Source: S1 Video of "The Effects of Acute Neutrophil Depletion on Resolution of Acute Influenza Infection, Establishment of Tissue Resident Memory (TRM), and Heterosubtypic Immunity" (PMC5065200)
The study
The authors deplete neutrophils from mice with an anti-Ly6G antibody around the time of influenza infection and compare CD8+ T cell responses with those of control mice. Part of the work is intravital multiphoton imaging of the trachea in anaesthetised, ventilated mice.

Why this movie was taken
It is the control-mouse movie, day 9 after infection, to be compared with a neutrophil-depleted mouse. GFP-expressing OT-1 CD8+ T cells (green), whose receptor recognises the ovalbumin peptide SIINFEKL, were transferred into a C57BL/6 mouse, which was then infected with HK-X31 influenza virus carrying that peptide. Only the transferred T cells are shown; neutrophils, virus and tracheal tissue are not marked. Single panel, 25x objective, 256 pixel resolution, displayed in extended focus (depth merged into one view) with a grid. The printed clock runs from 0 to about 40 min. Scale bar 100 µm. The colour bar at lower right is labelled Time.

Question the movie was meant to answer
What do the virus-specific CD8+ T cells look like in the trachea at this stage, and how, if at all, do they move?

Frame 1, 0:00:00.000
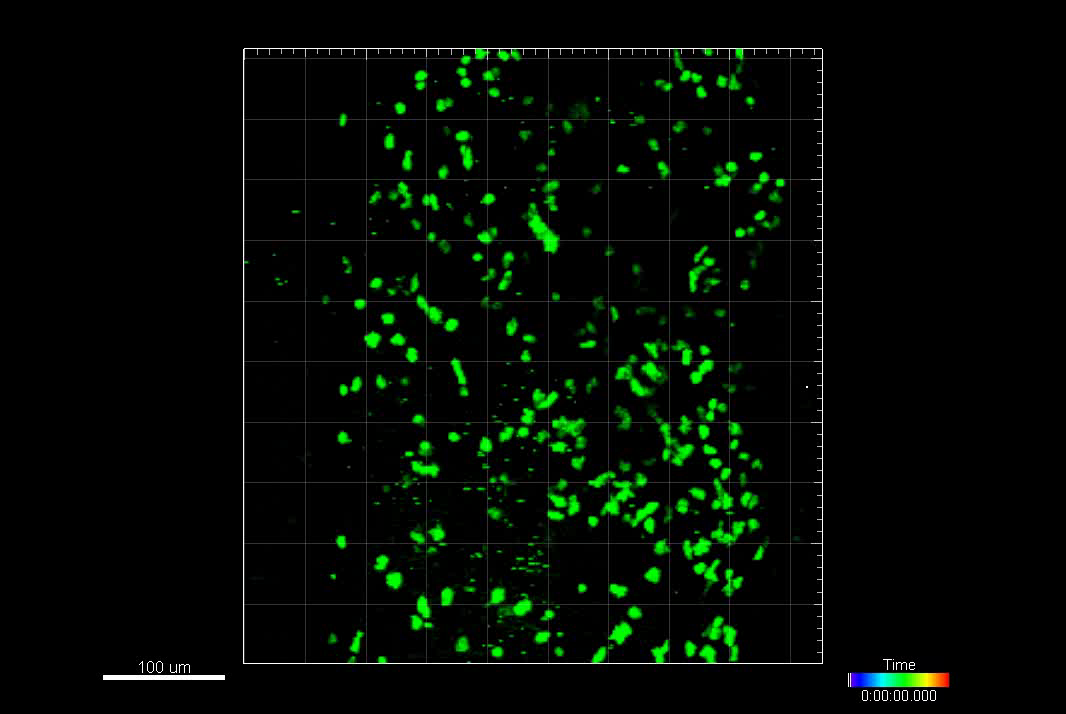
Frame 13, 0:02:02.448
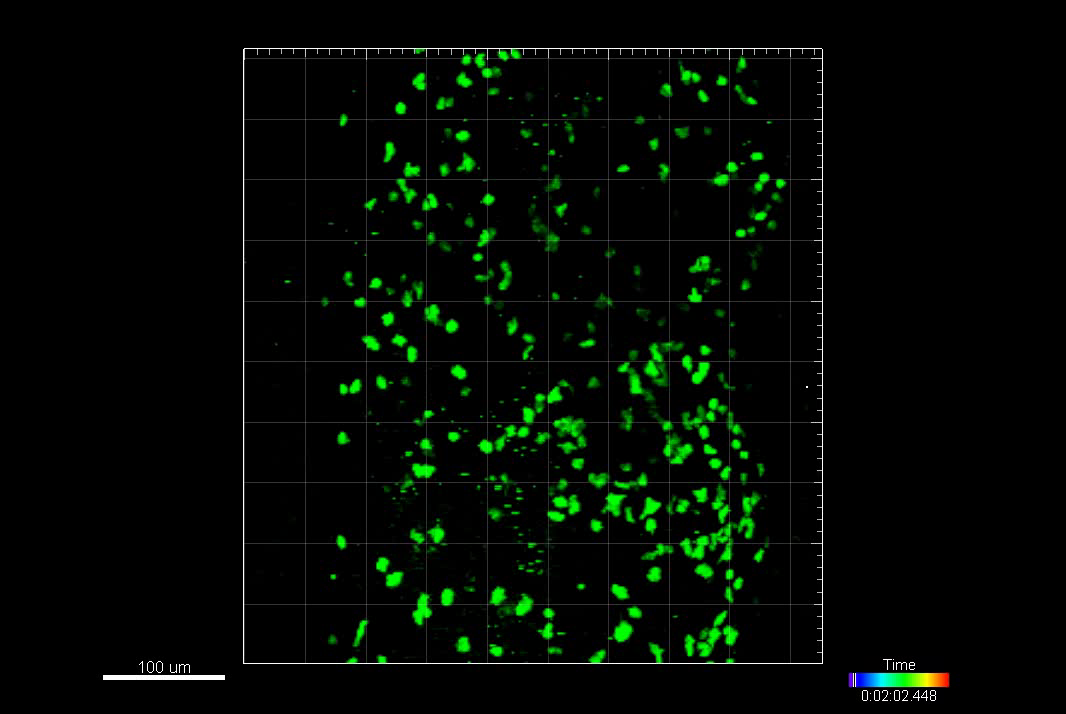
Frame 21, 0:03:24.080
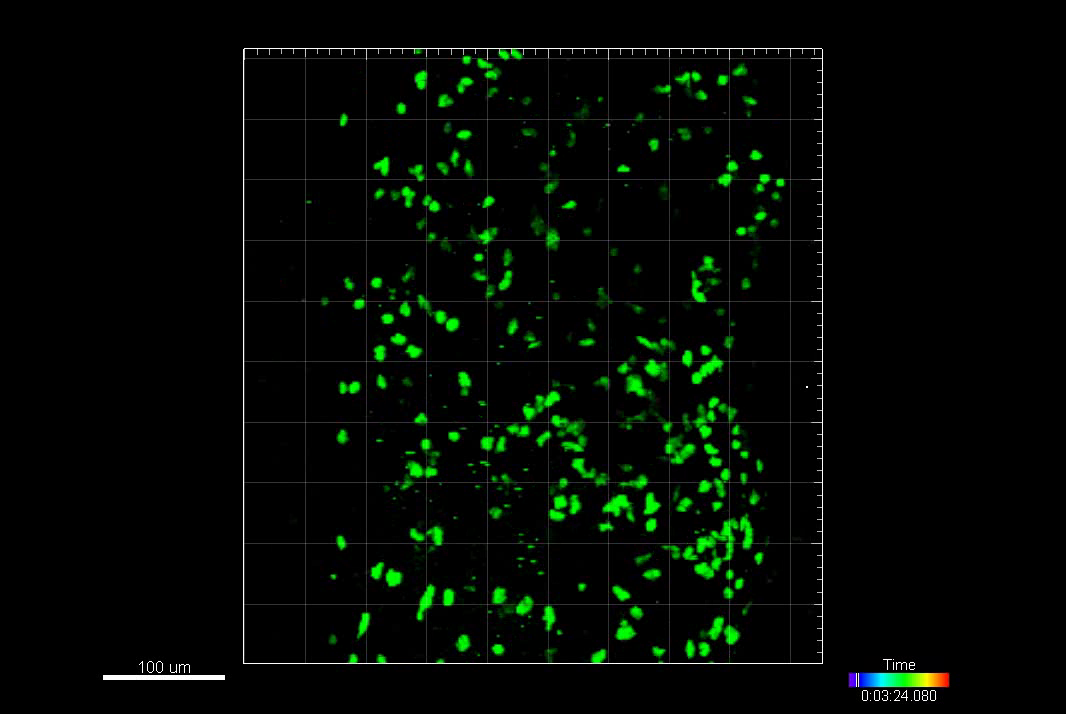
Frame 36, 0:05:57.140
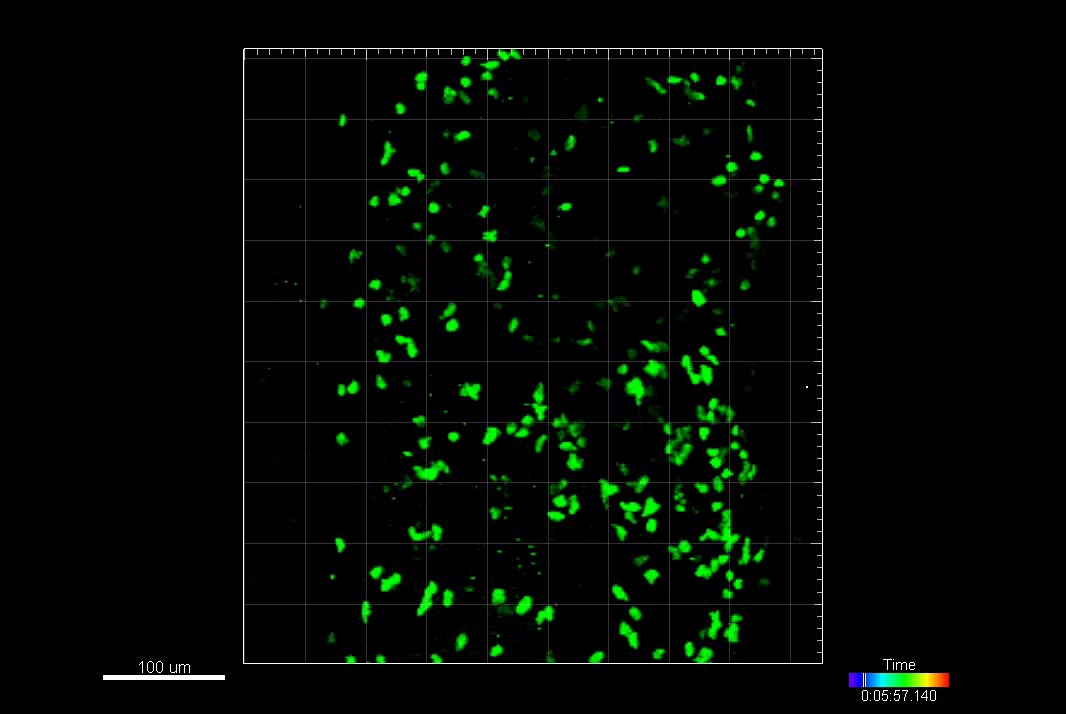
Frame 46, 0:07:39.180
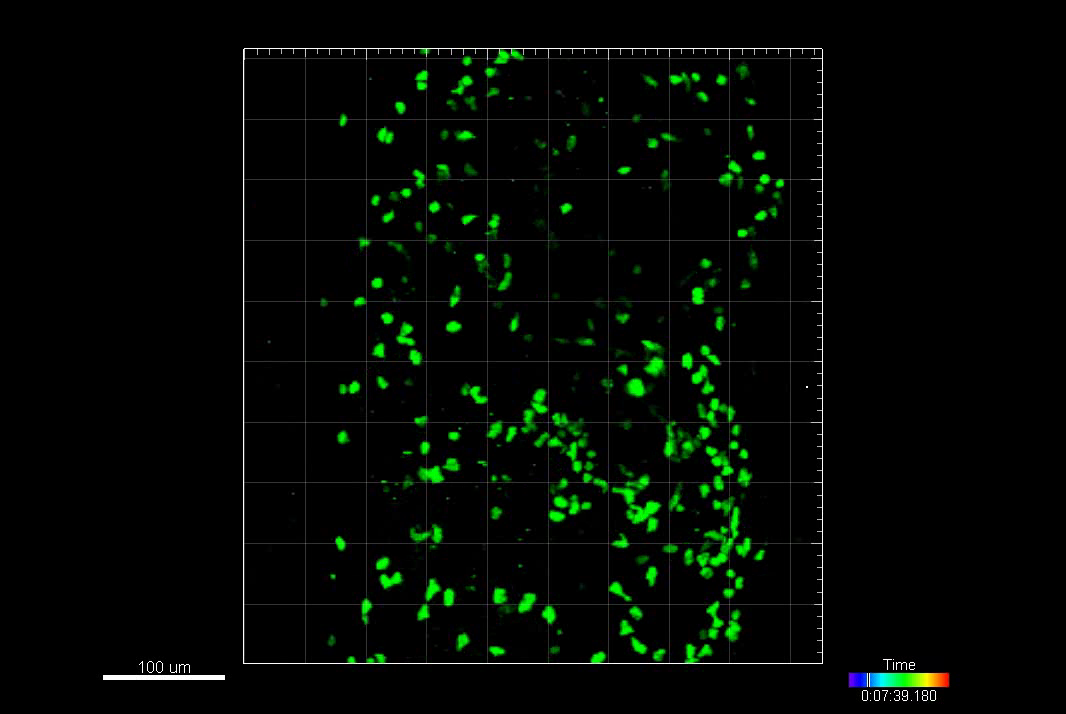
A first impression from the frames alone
Motility is zoned: isolated margin cells stay fixed while the crowded interior churns. Seen: a few compact cells spaced down the left margin, and a constellation of about five or six at the upper right, keep nearly the same arrangement from first to last frame. Interior groups are reordered. These fixed cells also serve as landmarks against whole-field drift. Inference: the margins may be a different layer or side of the curved wall, with early resident, antigen-arrested, dying or poorly supplied cells, or GFP-positive phagocytes. Stillness and low density coincide, but interior solo cells do move, so crowding cannot be the only cause.

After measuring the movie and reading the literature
Parked T cells: commoner at margins, not confined there
In one flu-infected mouse windpipe, virus-specific T cells at the left and upper-right edges of the view were more often parked for the whole 40 minutes (15 of 33) than T cells elsewhere (39 of 243), but most parked cells lay outside those edges, so stillness is more frequent there rather than confined to a zone.

What cannot be tested comes first: this is a single-colour depth projection from one control mouse, so layer, antigen, residency and death are out of reach, and only one other movie exists.

In this control trachea, nine days after infection, many virus-specific CD8+ T cells simply sit. The first reader noticed them at the left margin and upper right, and they are real. After removing repeated frames (48 true time points, 51 s apart), 14 of 15 hand-picked margin objects stayed within 5 um for 40 minutes. The fifteenth stretched and rounded up again without leaving, so at least one is alive and probing. Nine of nine interior cells picked for comparison were equally fixed.

To avoid picking, I asked of every starting cell whether its place stayed occupied. It did for 15 of 33 at the named margins and 39 of 243 elsewhere (p=0.0003, for regions chosen after looking). The excess is weaker against the neighbouring left interior (18/80, p=0.02) and not significant with a stricter radius (6/33 against 19/243, p=0.10). So stillness is commoner at these margins, but 39 of 54 parked places lie outside them, and the lower-right edge holds only 7 of 33. The 'zones' are differences in proportion.

The moving cells favour the lower right. Image correlation that needs neither detection nor tracking is lower there at three lags. Tracking exaggerates this: it scored the lower-right edge 7% arrested where occupancy finds 7/33, and frozen simulated cells acquire 1.3-1.7 um/min in that crowd against about 3 observed. Left versus lower right is also unsteady: weak in mid-movie (38/79 against 37/99) and strong in the last ten minutes (56/74 against 25/84).

The curved wall contributes. Near the edges moving cells travel less across than along the trachea in both movies (0.70 and 0.71, against 0.95 and 1.01 inside), as foreshortening predicts, although wall-guided crawling would look alike. Left-edge cells are also still along the axis, so projection is unlikely to be everything.

The neutrophil-depleted movie shows no margin excess (3/41 against 13/170), which fits the paper's faster movement after depletion but is one mouse.

The source paper calls control cells small, round and slow and plots a wide velocity spread without position. The same laboratory reported that on day 9 many cells are arrested and rounded while others migrate locally. What is left as new is a count by position in one movie, with its cause untested.

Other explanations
1. A distinct motionless margin compartment (other layer, residents, dead or starved cells): 0.15. For: 15/33 persistent vs 39/243 elsewhere. Against: identical fixed cells inside; at least one margin cell (L4) stretches and rounds up, so it is active; absent in the one other movie (3/41 vs 13/170). Death and residency cannot be tested.
2. Curved-wall foreshortening alone: 0.1. For: movers near edges have step dx/dy 0.70 (n=50) vs 0.95 inside (n=167), p=3e-5; S2 0.71 (n=58) vs 1.01 (n=208), p=9e-7. Wall-guided crawling would look the same. Against: left-edge cells are also still along the axis, rms over 5 min 1.5 vs 5.0 um, though this is p=0.055 for the named margins against adjacent left interior.
3. Crowding drives motion: 0.1 as sole cause. Track speed relates weakly to neighbour distance (rho -0.17); tile correlation does not relate to coverage (rho -0.03); occupancy persistence gives rho +0.22 and -0.02.
4. Tracker mislinking makes crowds look busy: it contributes. Frozen simulated cells give 1.25-1.73 um/min in the lower-right crowd vs 2.9-3.6 observed, and tracking underestimates arrest at the lower-right edge (0.07 vs 7/33). It does not explain the detection-free map. As sole cause 0.05.
5. Display: duplicates and loop frames removed. Signal falls 37% and detections 276 to 187, so dim cells are lost and whole-movie persistence is a lower bound.

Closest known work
PMC5028057 (opened), same lab, model, organ and day: 'many cells arrested and rounded in appearance compared to d8, while others exhibit rapid local migration'; one movie legend describes mostly arrested cells reaching out. Same: both behaviours at day 9 and probing by arrested cells. New here: only the counts by position (margins 15/33 vs rest 39/243) in one movie. I found no position map in the passages read.
PMC7444504 (opened): antigen and chemokine signals regulate arrest (<2 um/min) around days 8-9. Same behaviour classes; no position map in passages read.
PMC3606384 (opened): lung T cell motility after H1N1 varies with day and site. Differs: lung, no margin effect.
PMC5429620 (not opened; abstract): tracheal imaging method.

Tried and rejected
Strict margin-versus-interior binary: rejected (39/54 persistent places outside the named margins; lower-right edge 7/33). My first claim that the lower-right edge is only 7% arrested: withdrawn as a tracking underestimate. A smooth left-to-right decline: rejected, lateral thirds are 22/84, 9/82, 16/110. Density as driver: no consistent relation. Brightness: arrested 187 vs moving 180. Contiguous static patch: p=0.42. Greater permanence at edges: 17/25 vs 30/54 static cells remained so, not clearly different. Shape-frozen edge cells: overlap 0.68 (n=9) vs 0.76 inside (n=22), no sign of rigidity. Searches for zoned airway T cell motility found nothing closer.

